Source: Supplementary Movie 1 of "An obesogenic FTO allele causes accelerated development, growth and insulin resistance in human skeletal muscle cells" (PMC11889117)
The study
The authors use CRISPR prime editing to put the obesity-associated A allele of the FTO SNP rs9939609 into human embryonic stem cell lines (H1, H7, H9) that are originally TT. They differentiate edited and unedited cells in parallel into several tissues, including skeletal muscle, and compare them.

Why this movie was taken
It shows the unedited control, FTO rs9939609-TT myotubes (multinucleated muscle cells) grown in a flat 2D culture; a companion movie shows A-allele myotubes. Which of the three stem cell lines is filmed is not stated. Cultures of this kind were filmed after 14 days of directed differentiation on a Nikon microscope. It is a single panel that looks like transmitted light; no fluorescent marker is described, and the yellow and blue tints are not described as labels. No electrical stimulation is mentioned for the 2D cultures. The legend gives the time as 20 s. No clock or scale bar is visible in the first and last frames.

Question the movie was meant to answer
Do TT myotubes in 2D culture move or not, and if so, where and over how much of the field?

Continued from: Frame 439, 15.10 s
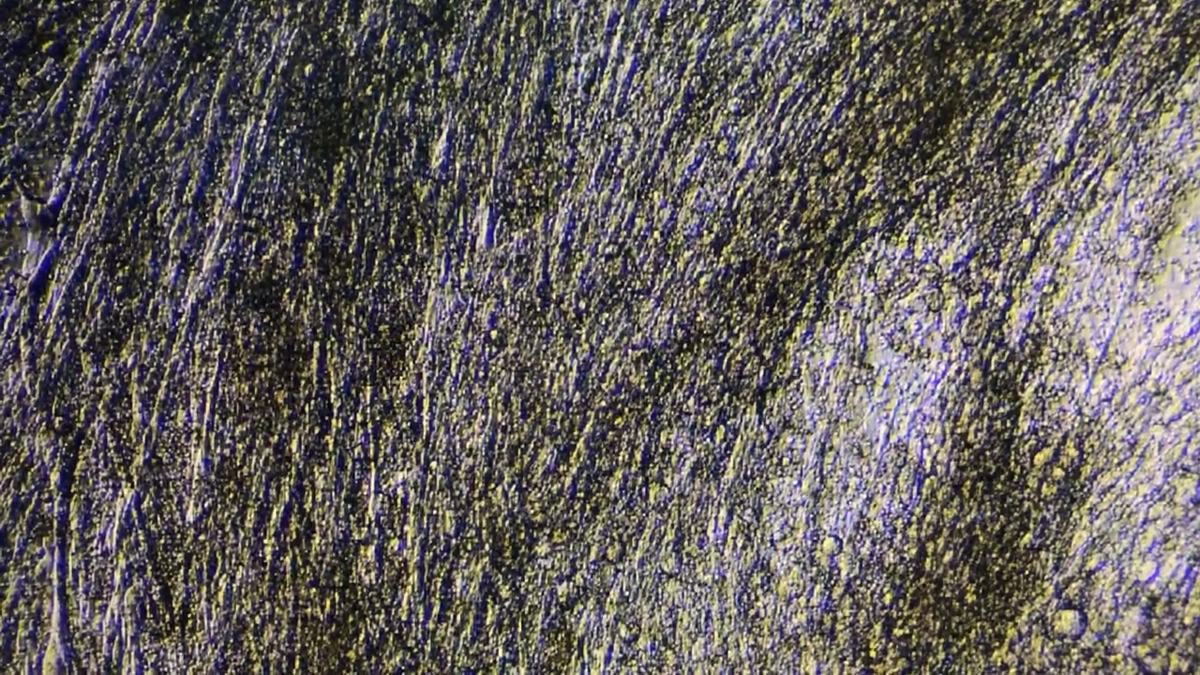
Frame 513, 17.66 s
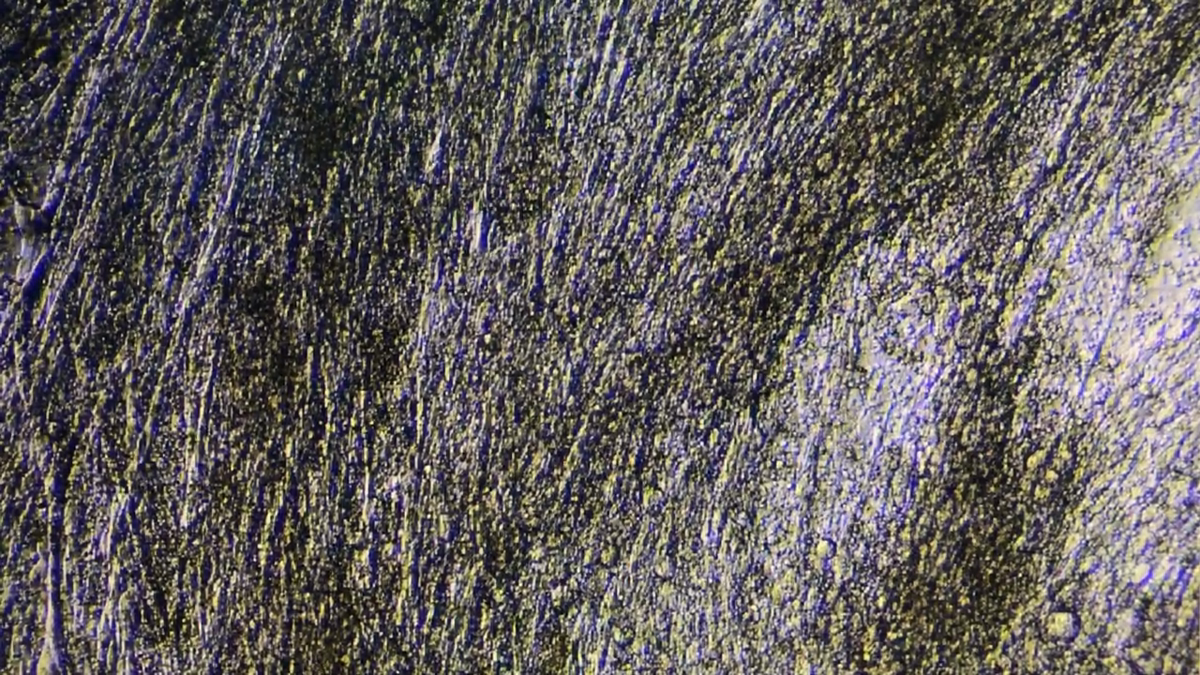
The main strand keeps up its beat, at about 15.8, 16.7 and 17.6 s, and its intervals have fallen to about 0.9–1.0 s. At this rate each relaxation, most of a second long, is barely complete before the next twitch begins; the excursions are also slightly smaller than near 9 s, perhaps because calcium is less fully cleared or stores less fully refilled between beats. That link is a guess, since calcium is not imaged.

The fibre on the fibre-rich side fires near 16.7 s on its slower cycle, and the tissue at the end of the narrow straight myotube is pulled from about 15.3 s. Each still follows its own timing. At the opposite edge the dark branched cell has not retracted from its gap, and most fibres and rounded cells away from the active sites keep their spacing.

The whole sheet also slides slowly by a small amount, mostly across the fibre axis, and this shared motion is larger than the twitches themselves. It changes no distance between cells, so slow drift of the dish or camera fits it, whereas the beats pull cells along one strand and let them return.

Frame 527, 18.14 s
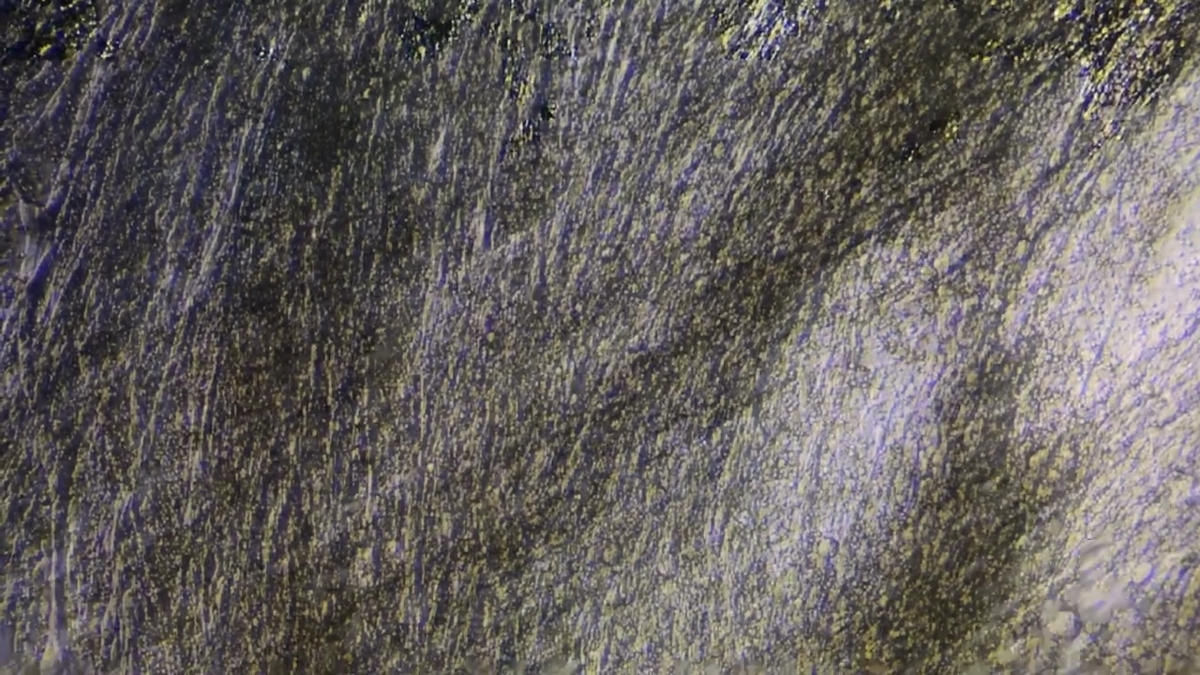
The main strand is in another twitch, begun at about 17.6 s, when the view is interrupted. It is displaced until about 18.07 s, as in its earlier beats, so its pacemaker has run since the last lurches without a missed beat. By 18.14 s the cell outlines fade abruptly over most of the sheet, but the narrow fibres and the large rounded cell in the thin, pale part of the culture keep essentially the same places. The dark branched cell beside its gap has not retracted either.

The fading is not a stronger contraction. None of the strand's beats has softened the outlines of the sheet, and a hard pull should move attached neighbours sideways before or while it lifts them out of focus. The remaining crisp patches also do not follow fibre boundaries. The same sudden fade, without displacement, came just before the first lurch at about 6.8 s, so the start of another jolt is likely, though a recording fault cannot be excluded. It hides the rest of this twitch.

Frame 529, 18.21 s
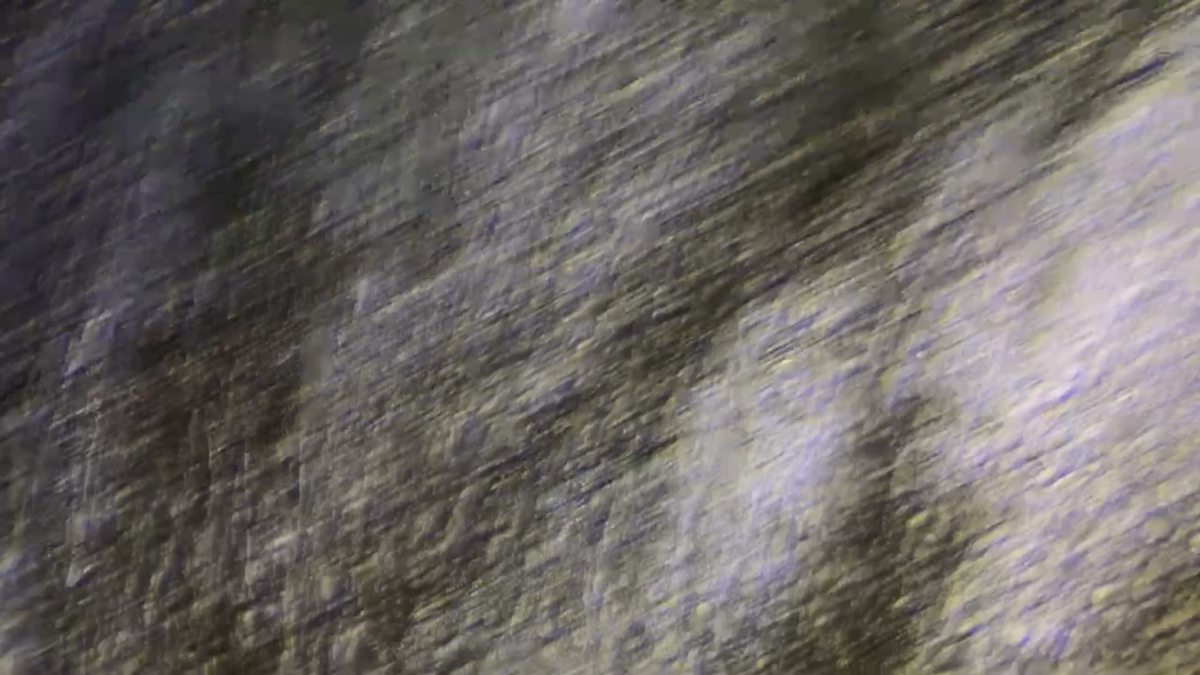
The TT myotubes are being carried by another outside movement, and their own beats are lost in it. Within 0.07 s every cell smears into streaks running obliquely across the fibres. The broad dark and pale areas of the culture, including the paler, thinner part, slide the same way by nearly a tenth of the field width. That is more than twenty times the largest excursion of the beating strand, reached in a fraction of its rise time. Shortening fibres should pull mainly along their length and draw attached neighbours together, whereas here even well-separated regions keep their spacing. A sheet fixed to its dish is also unlikely to move this far at once by cross-bridge cycling, as adhesions would resist it and the displacement should fade with distance.

The fading at 18.14 s fits the onset of this jolt. The strand had begun a twitch about half a second earlier and should now be relaxing, but the blur hides it, so this moment tells nothing about its rhythm.

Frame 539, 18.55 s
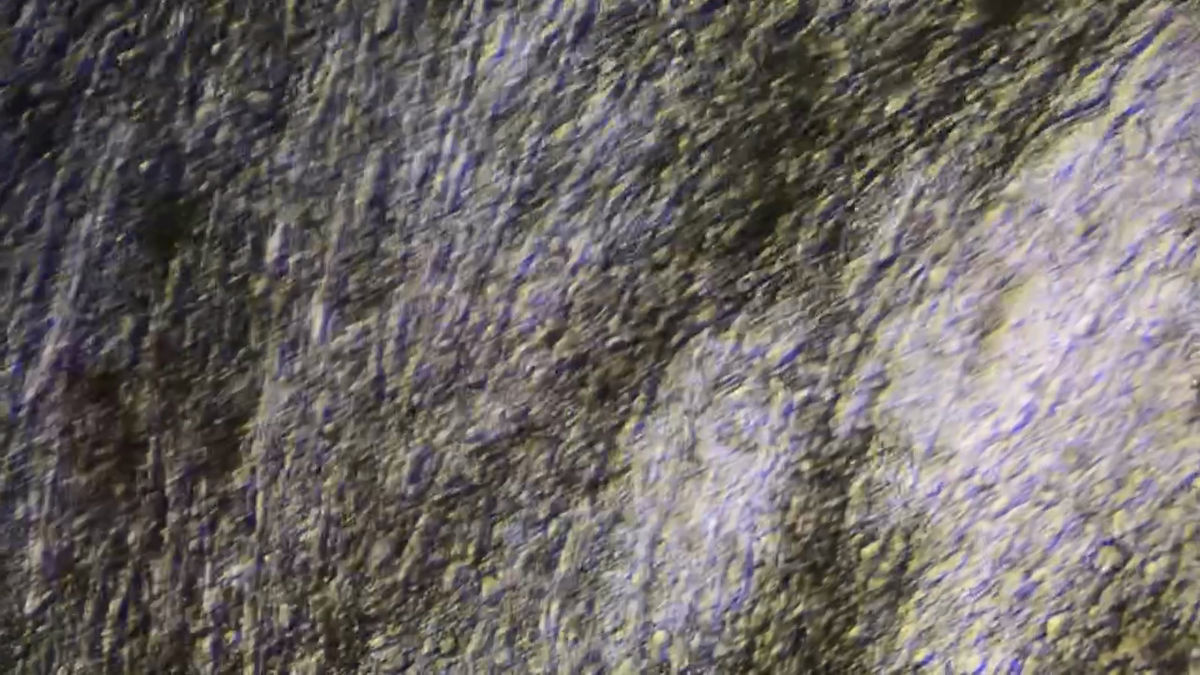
The TT myotubes are again carried as a rigid sheet, and the view is too brief and blurred to follow the beating strand. The jolt ends by 18.28 s, the sheet then stays nearly still until about 18.45 s, and a second, smaller lurch in the same direction smears the cells again. A large rounded cell near one edge, a ring-shaped feature in the pale central patch and a dark area near the opposite edge all move almost the same distance.

The brief sharp view adds a stronger test. Fibres run in different directions across this culture, nearly parallel on one side and distinctly more oblique beside the brightest area, so contraction should pull each region along its own axis. One shared displacement fits movement of the dish, stage or camera better.

The sheet has not recoiled, but 0.15 s is too short for a twitch like the strand's to relax, so rigidity is the better evidence here. At its last spacing the strand should fire close to 18.6 s; a pull that small would not show against this lurch.

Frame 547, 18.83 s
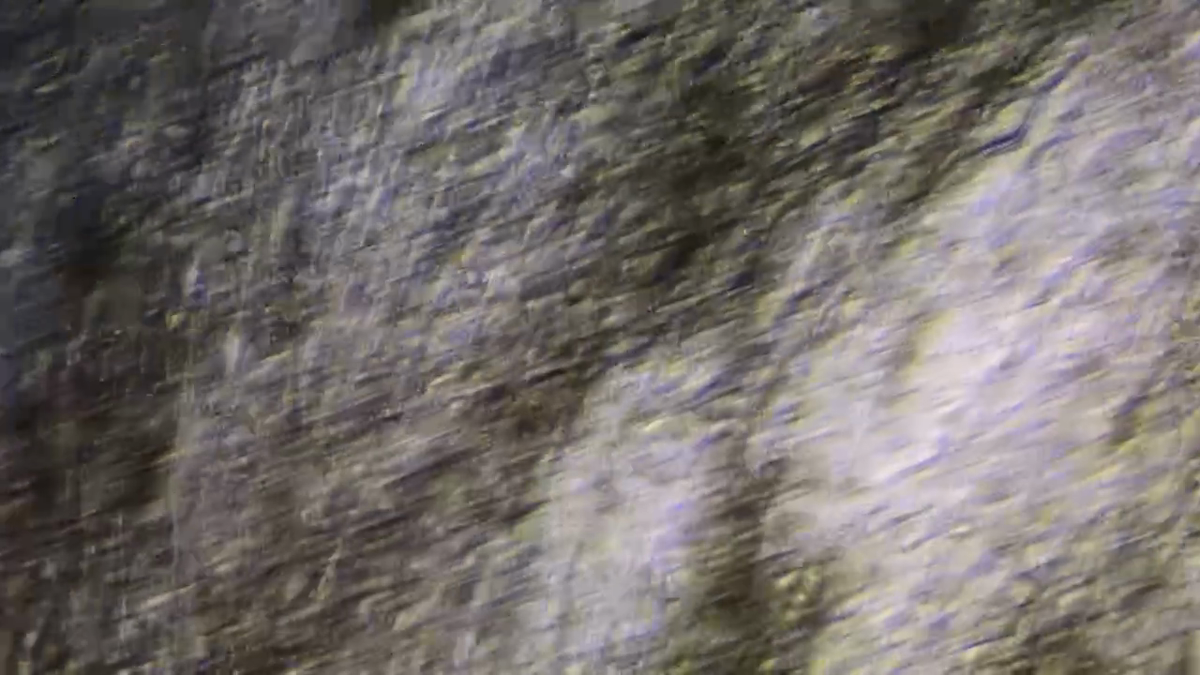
The TT myotubes are carried through a third lurch, which again hides any beat. Between about 18.59 and 18.69 s the cells are only partly in focus and the whole sheet keeps sliding, by about 1% of the field width, in the direction it is already travelling. Relaxing muscle should give the opposite, a spring back as calcium is pumped away, as the strand beside the pale patch did after each of its earlier twitches. Outlines then fade at 18.72 s and smear by 18.79 s, the same order as at 18.14 to 18.21 s, which supports reading that earlier fading as the start of a jolt.

By 18.83 s the pale central patch, the border of the brightest area and a dark region near the opposite edge have moved nearly equally, obliquely across the fibres. Myotubes pulling along their differing axes should distort this pattern. Stepwise movement of the dish, stage or camera remains likeliest. A beat of the strand would be due about now, but it cannot be seen or ruled out.

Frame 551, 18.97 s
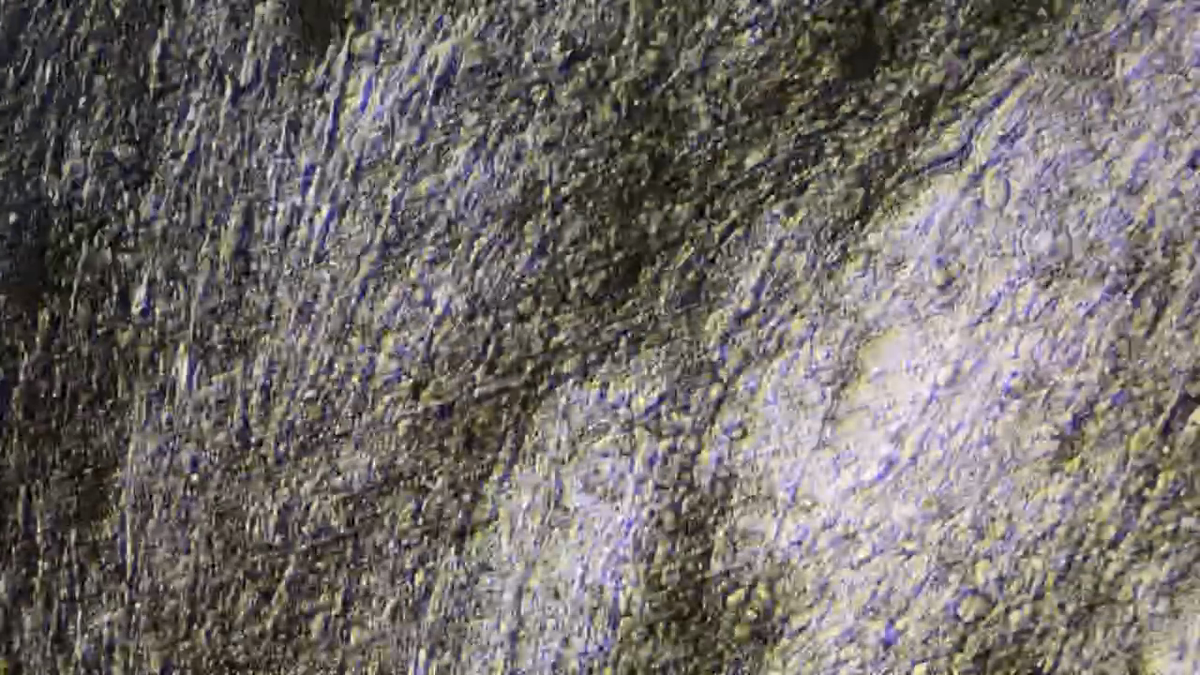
The TT myotubes end this lurch still attached and in their previous arrangement. The sheet moves least at first, jumps mainly across the fibres between about 18.86 and 18.93 s, and has nearly stopped by 18.97 s, about 4% of the field width from where it began. A dark kinked structure at the border of the brightest area, a cluster of large rounded cells and a long straight fibre far from both travel similar distances, so outside movement remains the best explanation. The beating strand took about 0.4 s to rise and moved far less.

The sharpened view shows an uneven culture. Aligned, narrow fibres stand out on one side, whereas rounded cells are conspicuous over much of the brightest area, with oblique fibres partly visible among them. The rounded cells are probably unfused, dying or lying over myotubes, so they do not show that contractile fibres are missing there. Indeed the most regular beat so far came from a strand beside that area. One newly sharp moment cannot show whether it is still beating.

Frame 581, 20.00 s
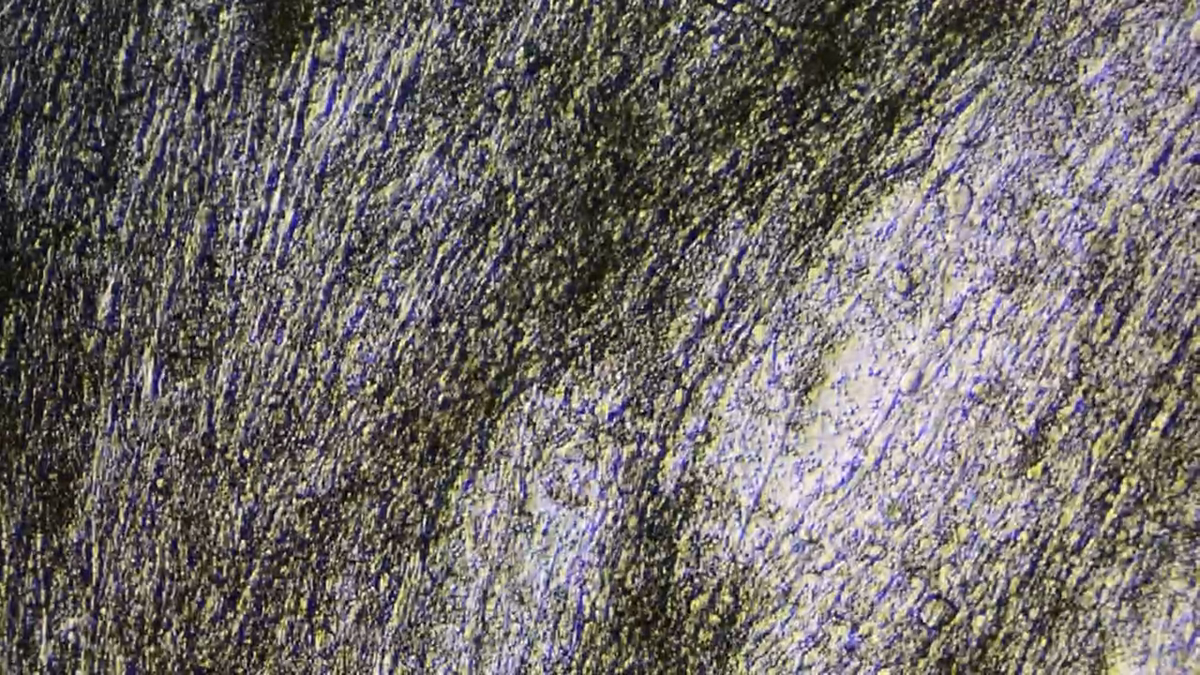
The main TT strand is still beating as the film ends. A last jump across the fibres, about 3% of the field width and shared by the large rounded cells, the pale patch and the far-side fibres, is over by about 19.14 s. The strand, now nearer the middle of the view, then relaxes until about 19.5 s, twitches again and is displaced by about 19.8 s. That is close to two of its last intervals after the beat at 17.6 s, so its pacemaker probably fired once unseen during the lurches and was not reset by them.

As detail returns, long oblique fibres appear through and beside the brightest area, among the rounded bodies. Most of these, like the parallel fibres on the far side, do not visibly shorten in this last 0.9 s.

Over 20 s these TT cultures show spontaneous contraction, but small, local and asynchronous: one regular strand and a few weaker or occasional fibres in an otherwise passive sheet. In the active ones firing, calcium release and sarcomeres are evidently coupled. Quiet neighbours may fire rarely, lack coupling or be held isometric; stimulation, calcium imaging and sarcomere staining would separate these.

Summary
Human stem-cell-derived myoblasts fuse into multinucleated myotubes. In mature ones, depolarisation releases calcium from the sarcoplasmic reticulum, myosin pulls on actin, and the cell shortens until calcium is pumped back. These TT myotubes form a crowded, largely aligned sheet in which a few fibres go through that mechanical cycle on their own. One strand beside the paler patch twitches throughout: every 1.3 s or so up to 6.76 s, then from about 8.2 s at intervals that fall from 1.2 to about 0.95 s by 17.6 s, and once more at about 19.5 s. Each twitch rises in roughly 0.4 s, relaxes over most of a second and draws the strand's ends together by about 1%. A mid-sheet myotube contracts once, slowly, at about 0.5–2.5 s, and two weaker sites twitch from about 8 s on at their own times. The rest of the sheet is passive. From 6.83 to about 7.86 s, and from about 18.14 to 19.14 s, the whole sheet moves in abrupt rigid steps without springing back, so the dish, stage or camera was probably moved.

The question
Yes, TT myotubes move, but only locally and weakly. The moving sites cover about 4% of the field between 7.9 and 18.1 s, and excursions are at most about 0.4% of the field width, smaller than the drift of the view. They are contraction and not drift because they stay with the same strand when the view shifts, converge along it, recover after each beat and differ in timing between sites. The large movements, as at 6.83 and 18.21 s, involve the whole field and should not be counted. In the companion A-allele movie a broad bundle contracts at about 0.4, 8.2 and 18.9 s; in the 8.2 s event over a third of the field moves by several times the TT excursion. So the visible contrast is of size, extent and rhythm, not of motion against none. Scale may differ, and one culture of each cannot show that the genotype causes it. Twitches hidden by blur or held isometric could be missed.

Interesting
The active fibres do not keep time: the main strand fires about once a second, a second fibre about every 1.65 s, a third irregularly. Each probably has its own membrane pacemaker with little electrical coupling to the others. I am confident of the timing, less of the cause. Paired recordings, or calcium imaging with a gap-junction blocker, would test it.

The strand quickens between 8 and 18 s, and its phase after 19 s fits a rhythm that ran on through the lurches. Warming, slow depolarisation or an effect of handling could raise the rate. Controlled temperature and voltage imaging would help decide.

Many small rounded bodies lie among the fibres, clearest at 10.00 and 12.55 s. They could be unfused progenitors, dying cells or debris. Their presence is clear, their identity unknown. PAX7, myosin heavy chain and cleaved caspase-3 staining would distinguish them, and a fusion index would show whether incomplete fusion accompanies the sparse twitching.

A thick myotube ends in a swollen tip beside a cell-free gap at 0.00 s. It may have lost anchorage, perhaps under earlier tension, or its end may never have attached. This is a guess, because no retraction was seen. Long-term imaging with vinculin staining and traction-force measurements would help decide.

